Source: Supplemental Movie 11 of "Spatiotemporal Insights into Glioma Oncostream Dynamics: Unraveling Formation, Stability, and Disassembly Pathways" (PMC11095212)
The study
The authors culture mouse high-grade glioma cells on laminin-coated glass-bottom dishes as a model of oncostreams, their name for bundles of aligned, spindle-like cells in gliomas. They film the cells by time-lapse confocal microscopy under different seeding densities and drug treatments and track their movement.

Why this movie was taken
It is part of a test of neurotransmitters. The cells are GFP+ NPA glioma cells (NRAS-G12V, p53 knockdown, ATRX knockdown) treated with 5 µM histamine; untreated and glutamate-treated cells were filmed separately. Green is GFP in the tumour cells; no other marker is shown. Single panel, 20X lens, field about 425 × 425 µm (0.415 µm per pixel), one image every 10 min for about 16 h. No clock, scale bar or treatment label is visible in the two frames checked; the treatment is taken from the movie's number. The time between seeding and filming is not clearly stated for this experiment.

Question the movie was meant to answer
Does histamine affect how these glioma cells move and how they are arranged relative to one another, and if so, how?

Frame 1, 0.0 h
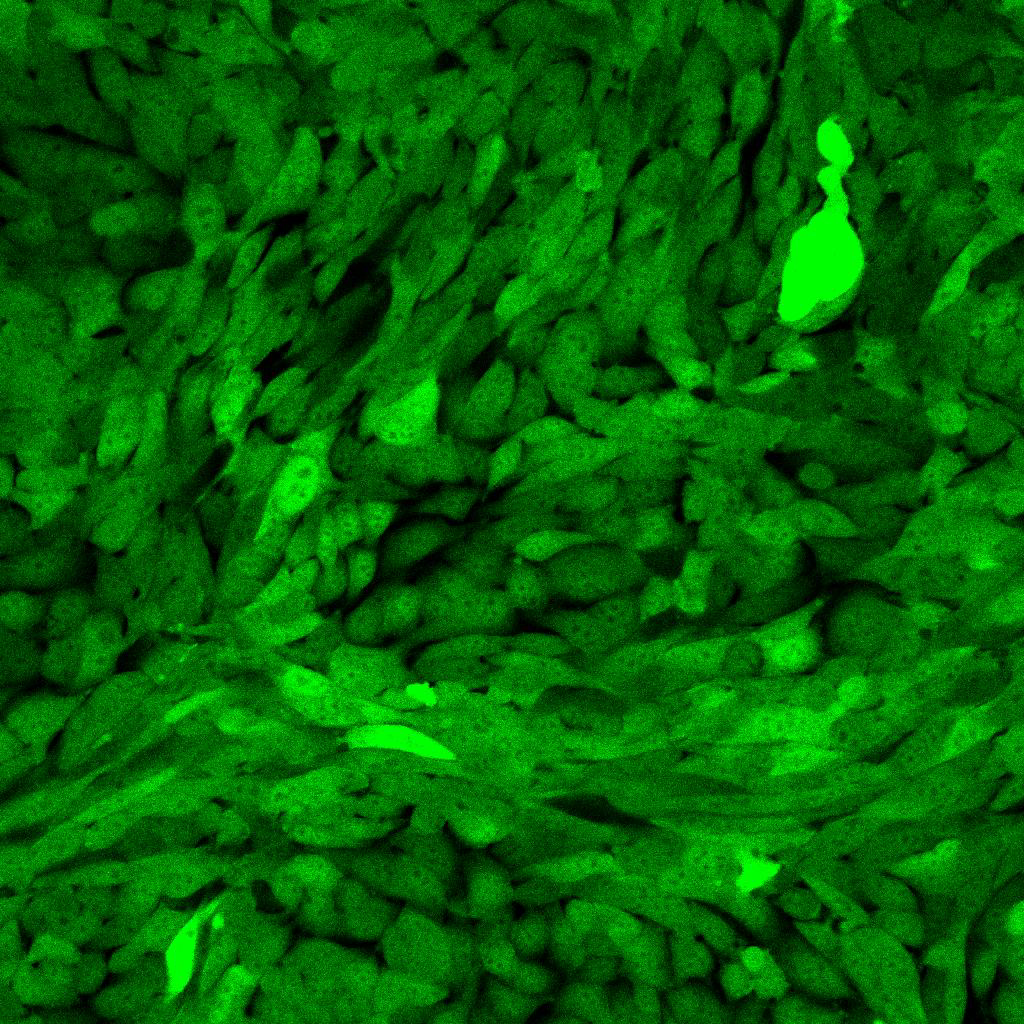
These NPA glioma cells have already packed into a near-confluent sheet on laminin and sorted into domains of shared orientation. A broad band of long, spindle-shaped cells runs side by side across the lower half, a second group of elongated cells lies obliquely in the upper left, and rounder or polygonal cells fill the areas between and below them. The band is an oncostream-like arrangement, and it was there when filming began, so histamine cannot be credited with it from this frame.

GFP fills each tumour cell, often leaving nucleoli as small dark spots. Brightness varies between neighbours, probably through differing expression or cell thickness; the few saturated cells, including a large one with a beaded extension, may be strong expressers or rounded, unhealthy cells.

Migrating cells generally pull on laminin through integrins and actomyosin. In crowded sheets, elongated cells tend to align because they steer along or around one another, though alignment alone does not tell whether they travel in one direction or in opposing lanes. Histamine receptors can raise calcium or alter cAMP, either of which could change contractility and adhesion; whether these cells carry them is not shown. The test is whether speed, direction or alignment now shifts, judged against the untreated movie.

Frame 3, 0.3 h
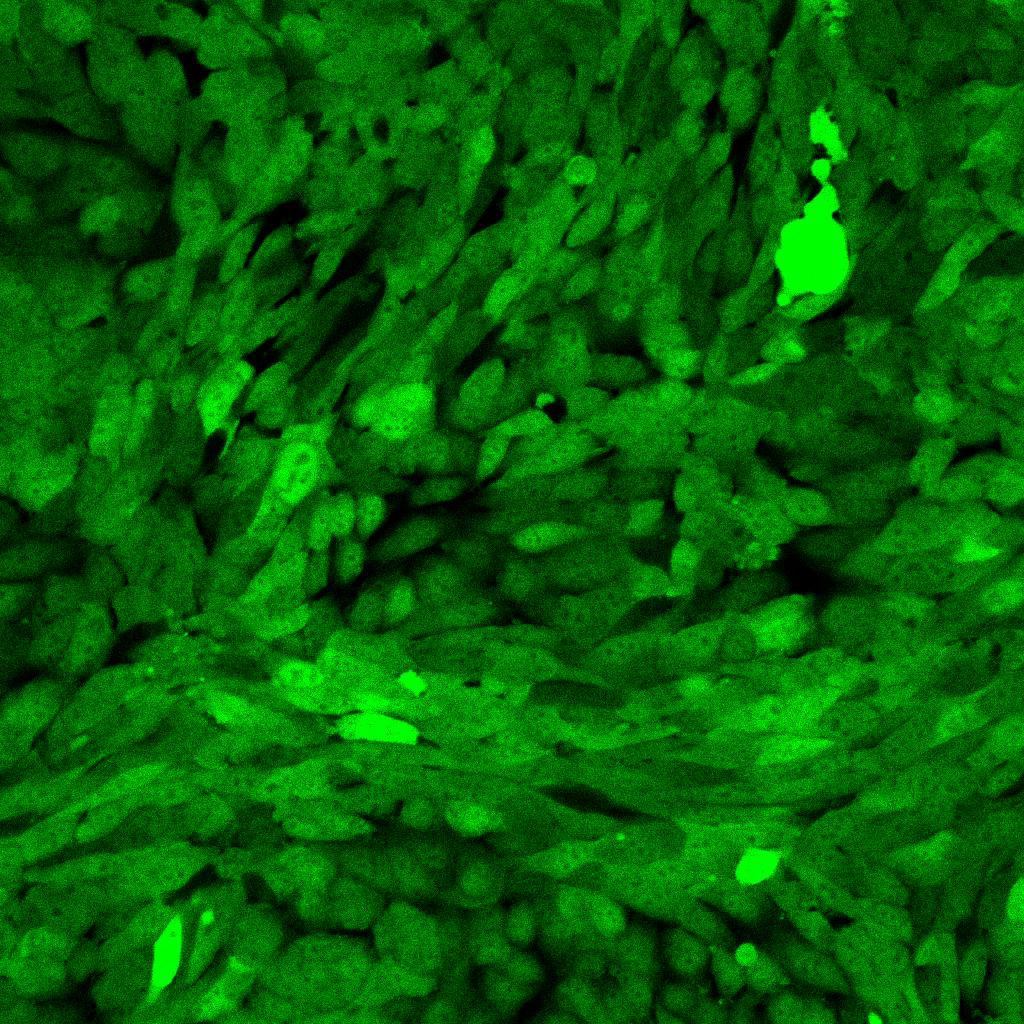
The aligned band and the oblique domain keep their architecture over these 20 minutes, while individual cells change shape within them. Bright cells in separate domains shift by a few micrometres in much the same direction, so most of that displacement is probably sample drift rather than collective migration.

Between the two domains, one cell develops a knobbly, blebbed margin by 0.2 h and keeps it at 0.3 h as a gap opens beside it. Blebs form when actomyosin pressure pushes membrane off a weakened cortex. Early apoptosis, contraction with detachment, or bleb-driven movement could each explain this.

The large saturated cell becomes lobed and its beaded extension thins into nearly separate pieces, which strengthens the guess that it is unhealthy. In the band, a bright spindle cell shortens by roughly a quarter, probably by drawing in its pointed end.

Histamine could alter contractility, but a few cells changing shape this early cannot show that it did.

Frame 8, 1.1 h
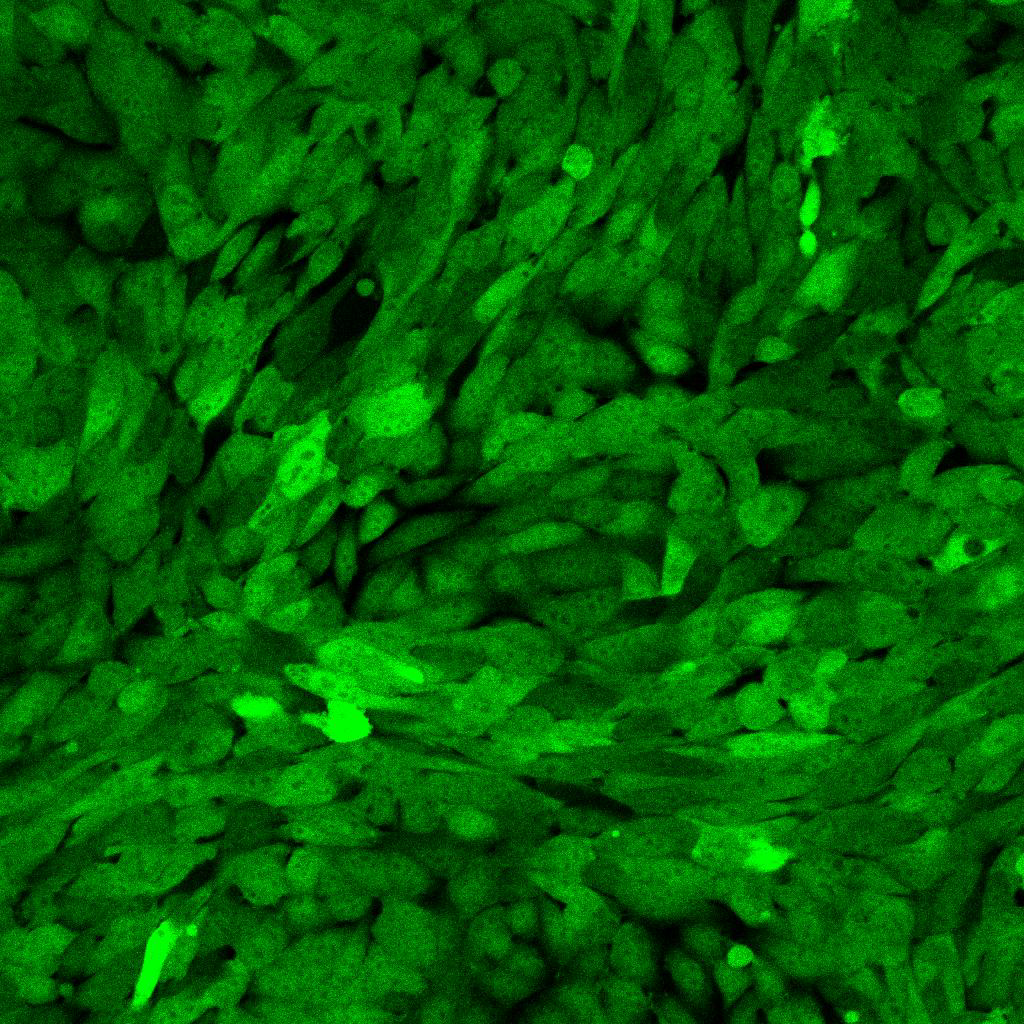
The glioma sheet keeps its domains while the cells inside the oncostream-like band begin to rearrange along its axis. The bright spindle cell draws in one end by about 20 µm, mostly by 0.6 h, while its opposite end advances little and later extends ragged projections. A second bright cell, tentatively tracked, shifts about 15–20 µm the other way. Cells elsewhere shift much less, so drift cannot explain this. It hints at two-way traffic, but two cells cannot define the flow.

The knobbly margin is gone by 0.8 h, leaving a smooth-edged cell there. Either the blebs were withdrawn by a recovering cortex or a neighbour replaced that cell; no corpse supports apoptosis. The large saturated body disappears between 0.5 and 0.8 h, leaving beads, probably by detaching or leaving the focal plane, as a neighbour spreads into its place. In the oblique domain a pocket widens, probably through local contraction.

None of this yet separates histamine from ordinary turnover.

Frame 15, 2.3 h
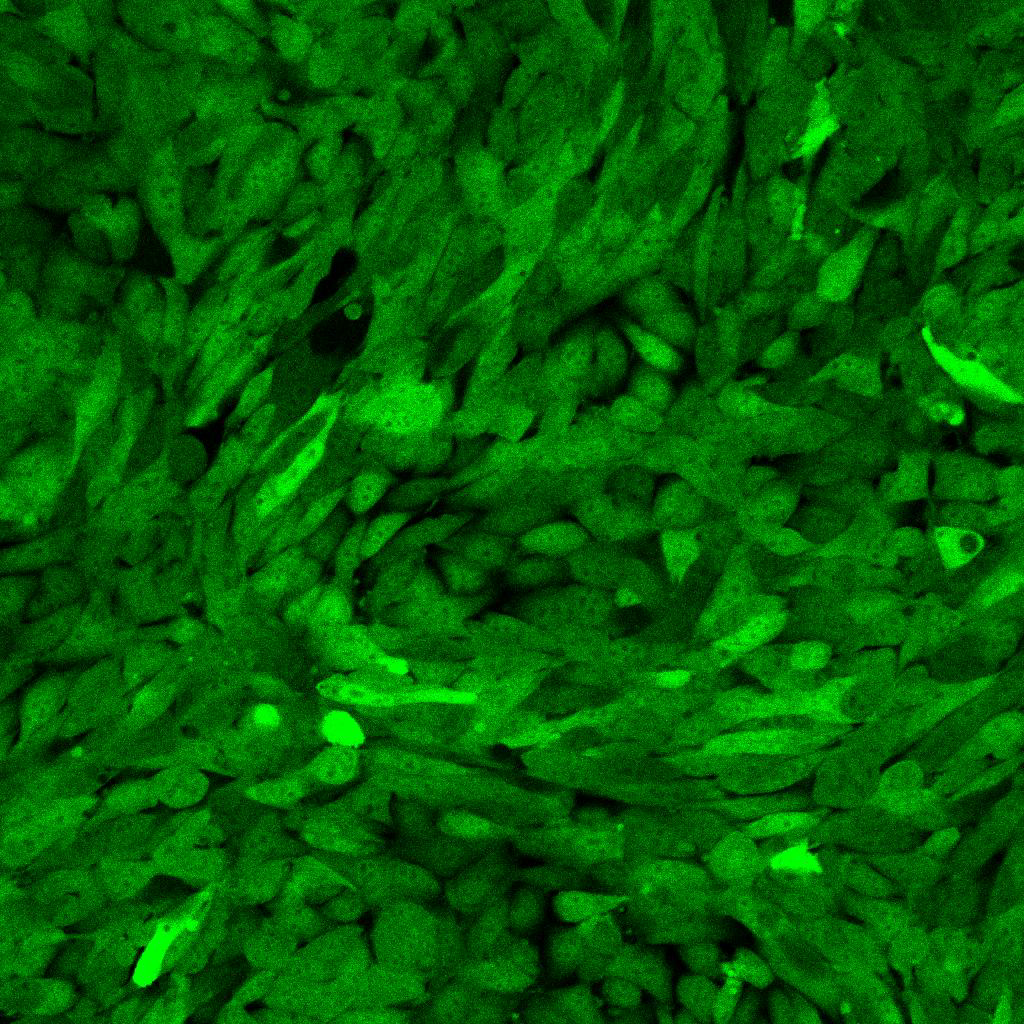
The glioma cells keep the domain pattern but lengthen, shorten and round up on their own schedules inside it. In the band, one bright cell stretches into a spindle about 65 µm long, mostly by 1.9 h. Another elongates along the same axis, then shortens by 2.3 h, ending roughly 10–15 µm further on. That fits a protrude-then-contract cycle driven by actin and myosin. Both extend toward the same end of the band, so they do not strengthen the two-way hint.

Two bright neighbours round up, losing their ragged edges; mitotic entry, detachment or death could each explain this.

Outside the band, a strongly expressing cell enters from beyond the field, its tip gaining about 30 µm between 1.5 and 1.9 h before slowing. Beside it, a compact cell breaks into bright bodies between 1.9 and 2.1 h and then shrinks, resembling apoptosis; whether the newcomer contributed is unknown. In the oblique domain, a broad cell narrows along its neighbours' axis.

Histamine's role remains unresolved without the untreated movie.

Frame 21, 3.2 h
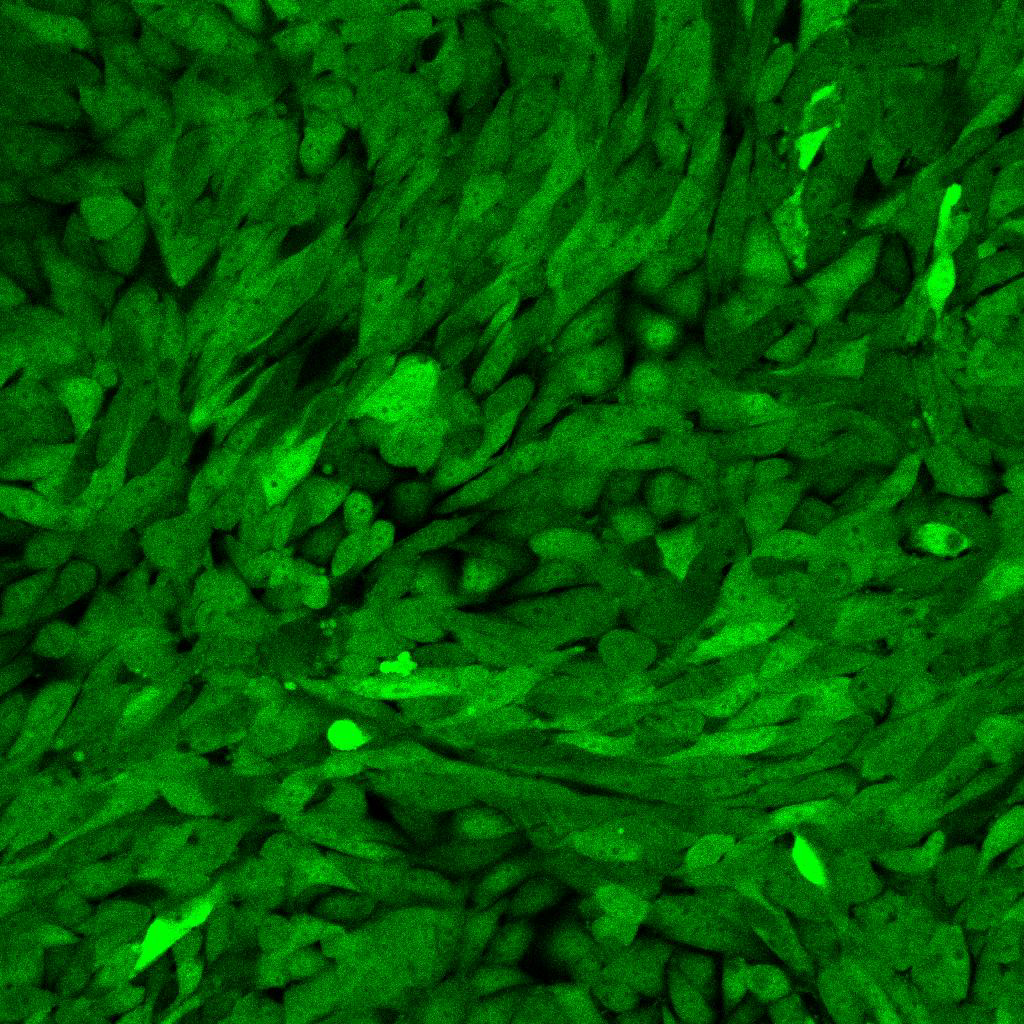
The glioma sheet loses cells where the oblique domain meets the oncostream-like band. A long, curved cell linking them stays stretched until 2.9 h, crumples into a blebbed mass by 3.1 h, and by 3.2 h leaves only small bodies as neighbours round up beside a gap. Such collapse fits actomyosin contraction in apoptosis, but tearing loose under tension could look similar. Below it, a bright cell end separates by 2.7 h and becomes lobed, also suggesting fragmentation.

Of the two rounded cells, one fades by 2.6 h, and the other stays compact without dividing, which makes mitosis less likely for it.

The newcomer bends, turns by 2.6 h, then travels roughly 45 µm over the interval, trailing a thin process, so it is truly motile. The 65 µm band spindle shortens to about 45 µm, and cells partly fill the oblique domain's pocket.

The band persists; histamine's part in these losses is unknown.

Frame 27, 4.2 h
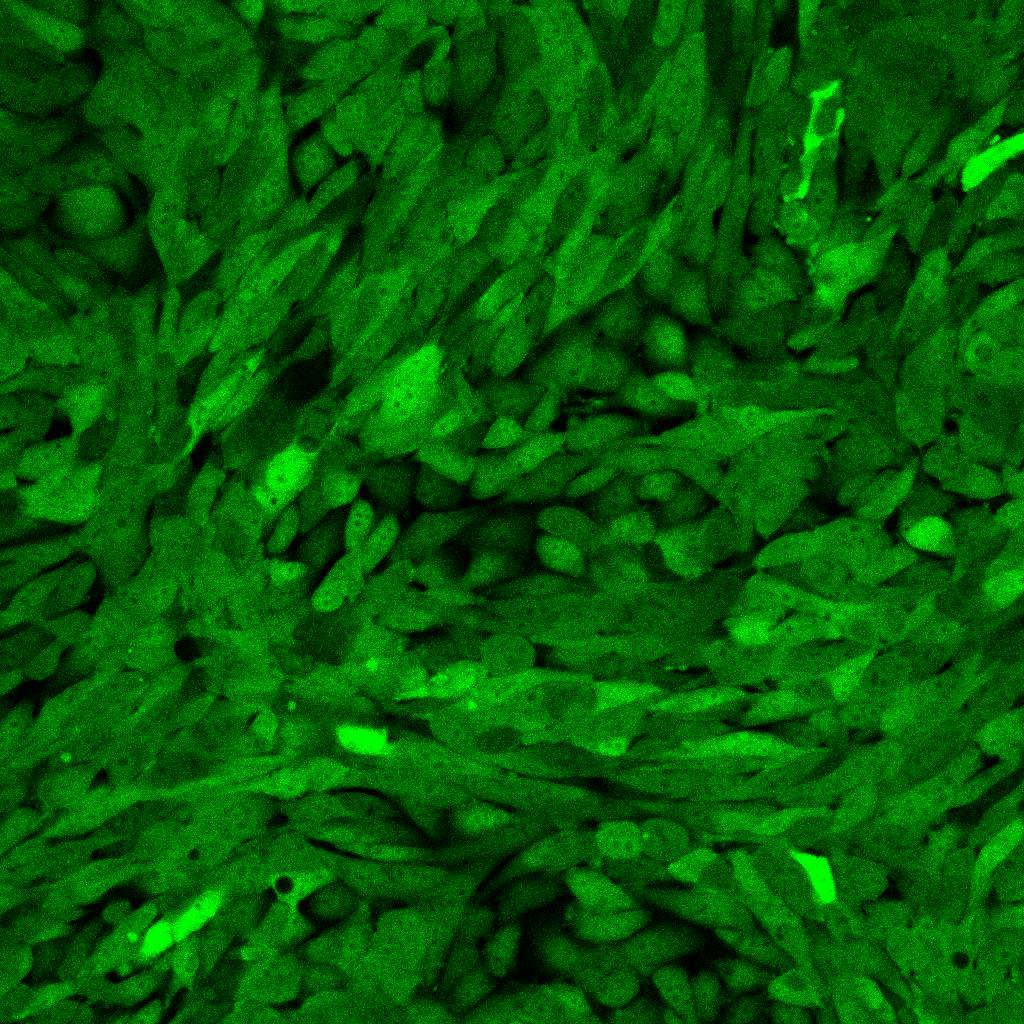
[4.2 h] The glioma sheet keeps its domains while single cells move, round up or re-spread. The bright newcomer travels in bursts: it stays nearly in place until 3.6 h, then draws its body toward its long process and pulls in its rear by about 40 µm, reaching the field edge by 4.2 h. Such extend-then-haul movement fits actomyosin contraction behind a process anchored ahead. Elongated cells then occupy its vacated lane, so paths through the crowd reseal quickly.

The compact bright cell in the band lengthens again from 3.7 h, which weakens death as the explanation for its rounding. Nearby fragments scatter and largely vanish, through engulfment or loss from the focal plane.

In the upper left, a polygonal cell becomes a large smooth sphere with a clear border, mostly by 3.9 h, perhaps entering mitosis, though no division is visible.

The band neither dissolves nor visibly tightens, so no histamine effect on alignment is evident yet.

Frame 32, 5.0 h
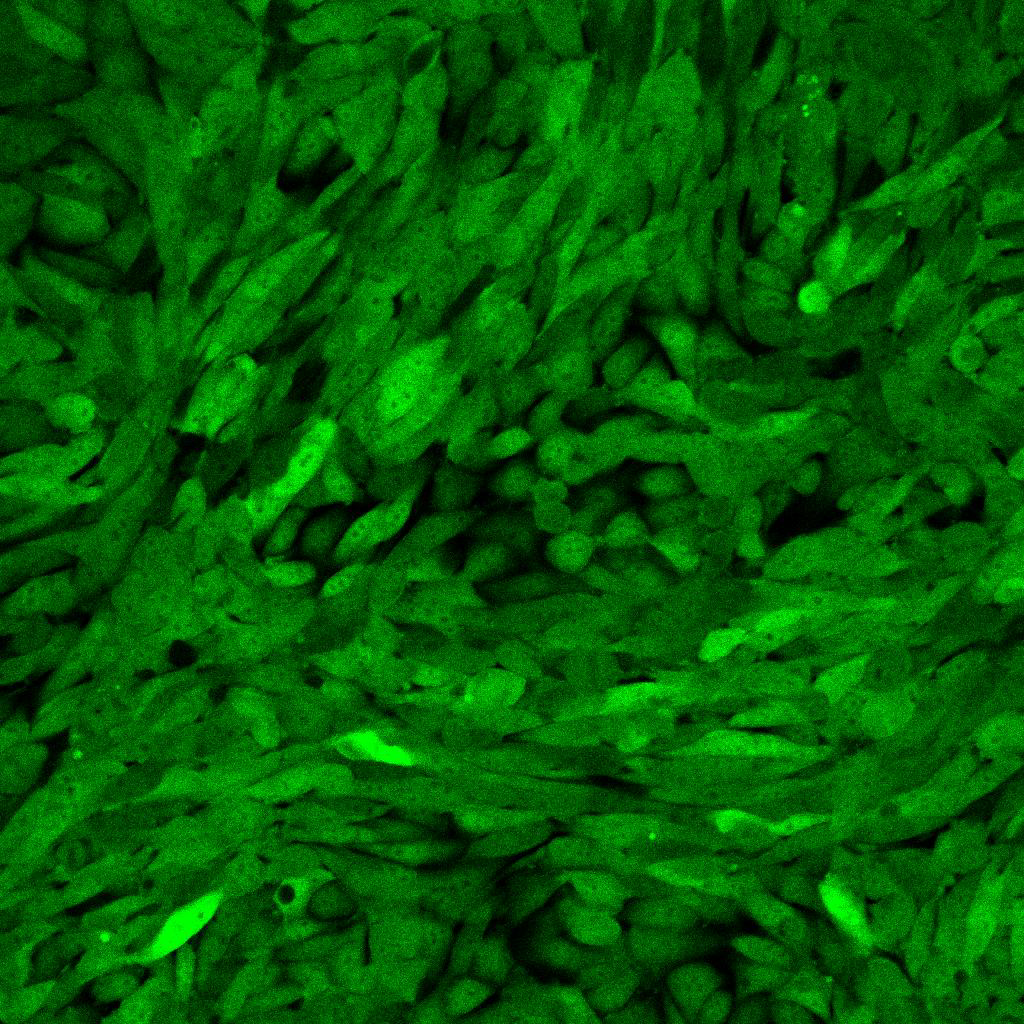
The glioma sheet keeps rearranging locally around a stable band. In the upper right, a ragged, strongly expressing cell breaks up: it shrinks by 4.5 h and leaves only scattered bodies by 5.0 h, a sequence that fits apoptotic fragmentation, with clearance or loss from focus. Just below, one end of a broad cell rounds from about 4.5 h into a smooth ball roughly 12 µm wide, which could be a cell extruding, a large bleb or mitotic rounding.

Elsewhere, compact cells re-spread. The bright cell in the oblique domain lengthens from about 30 to 50 µm along its neighbours' axis, and a short cell in the band tapers along the band, mostly after 4.8 h. Neighbours probably guide this stretching. Another cell below the band extends a process first, then pulls its rear forward about 15 µm.

A gap opens above the band as a broad cell draws back, probably by contraction. The large sphere in the upper left loses its round outline by 5.0 h, but daughters cannot be identified. Histamine's role remains unresolved.

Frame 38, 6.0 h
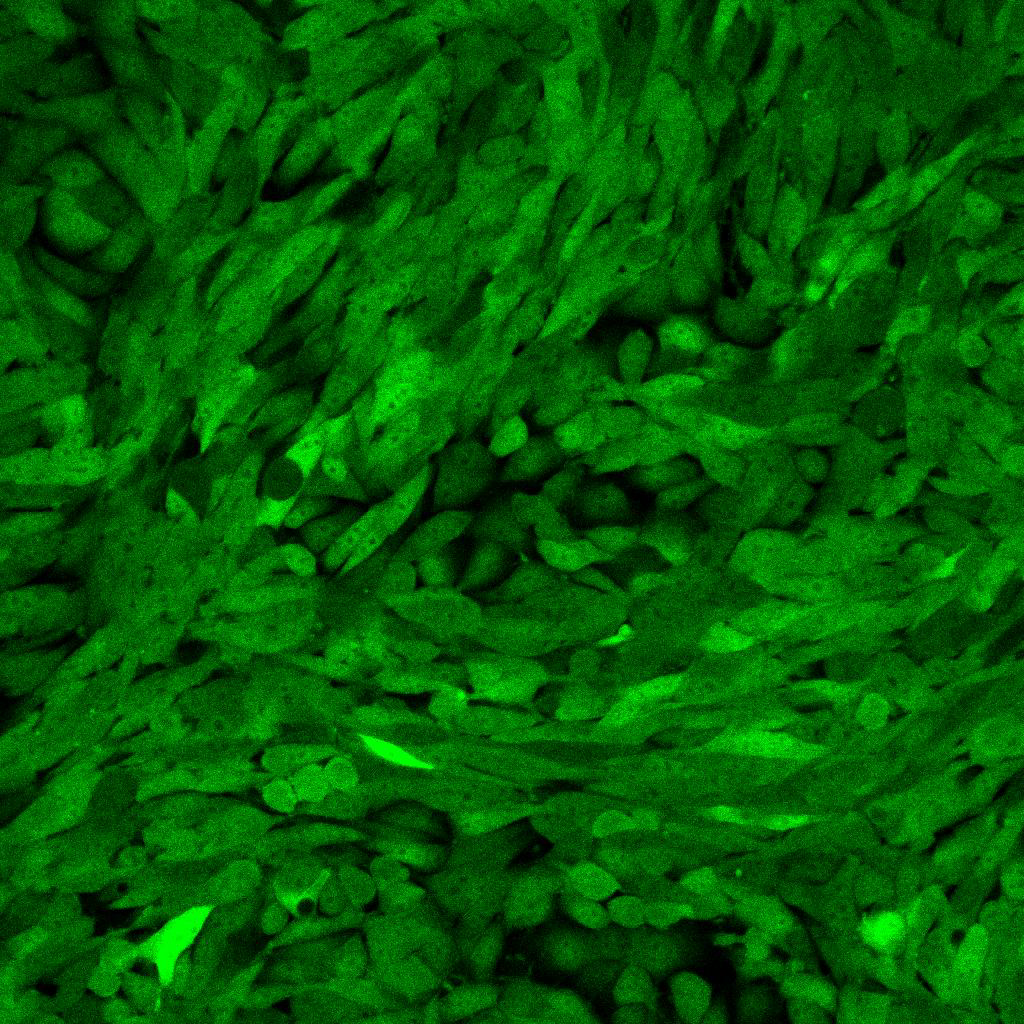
The glioma sheet adds cells inside and beside the oncostream-like band. Within the band, a cell that has rounded up to about 20 µm at 5.2 h becomes two touching bodies at 5.3 h, each with a dark bar across it, and both flatten from 5.5 h. Condensed chromosomes exclude soluble GFP, so the bars are probably separating chromosome sets and this is a division. At the band's lower edge, two rounded cells touch by 5.5 h; one carries a similar bar at 5.5–5.7 h, three bodies lie in a row at 5.8 h, and they flatten into a cluster by 6.0 h. Another matched pair appears below the band at 5.8 h and becomes two adjacent ovals, probably also daughters.

The bright cell below the band changes from a spindle to a compact ball by about 5.5 h and shifts roughly 15 µm. The earlier smooth ball shrinks to about 6 µm by 5.5 h, which weakens extrusion and favours a bleb or transient rounding.

In the oblique domain, a dim, rounded cell presses into or across the bright cell from about 5.8 h, probably squeezing past; engulfment is not shown.

Spreading cells close the gap above the band by 5.5 h, while one below widens. The band keeps its alignment even as cells divide in it, so histamine is not visibly dismantling it.

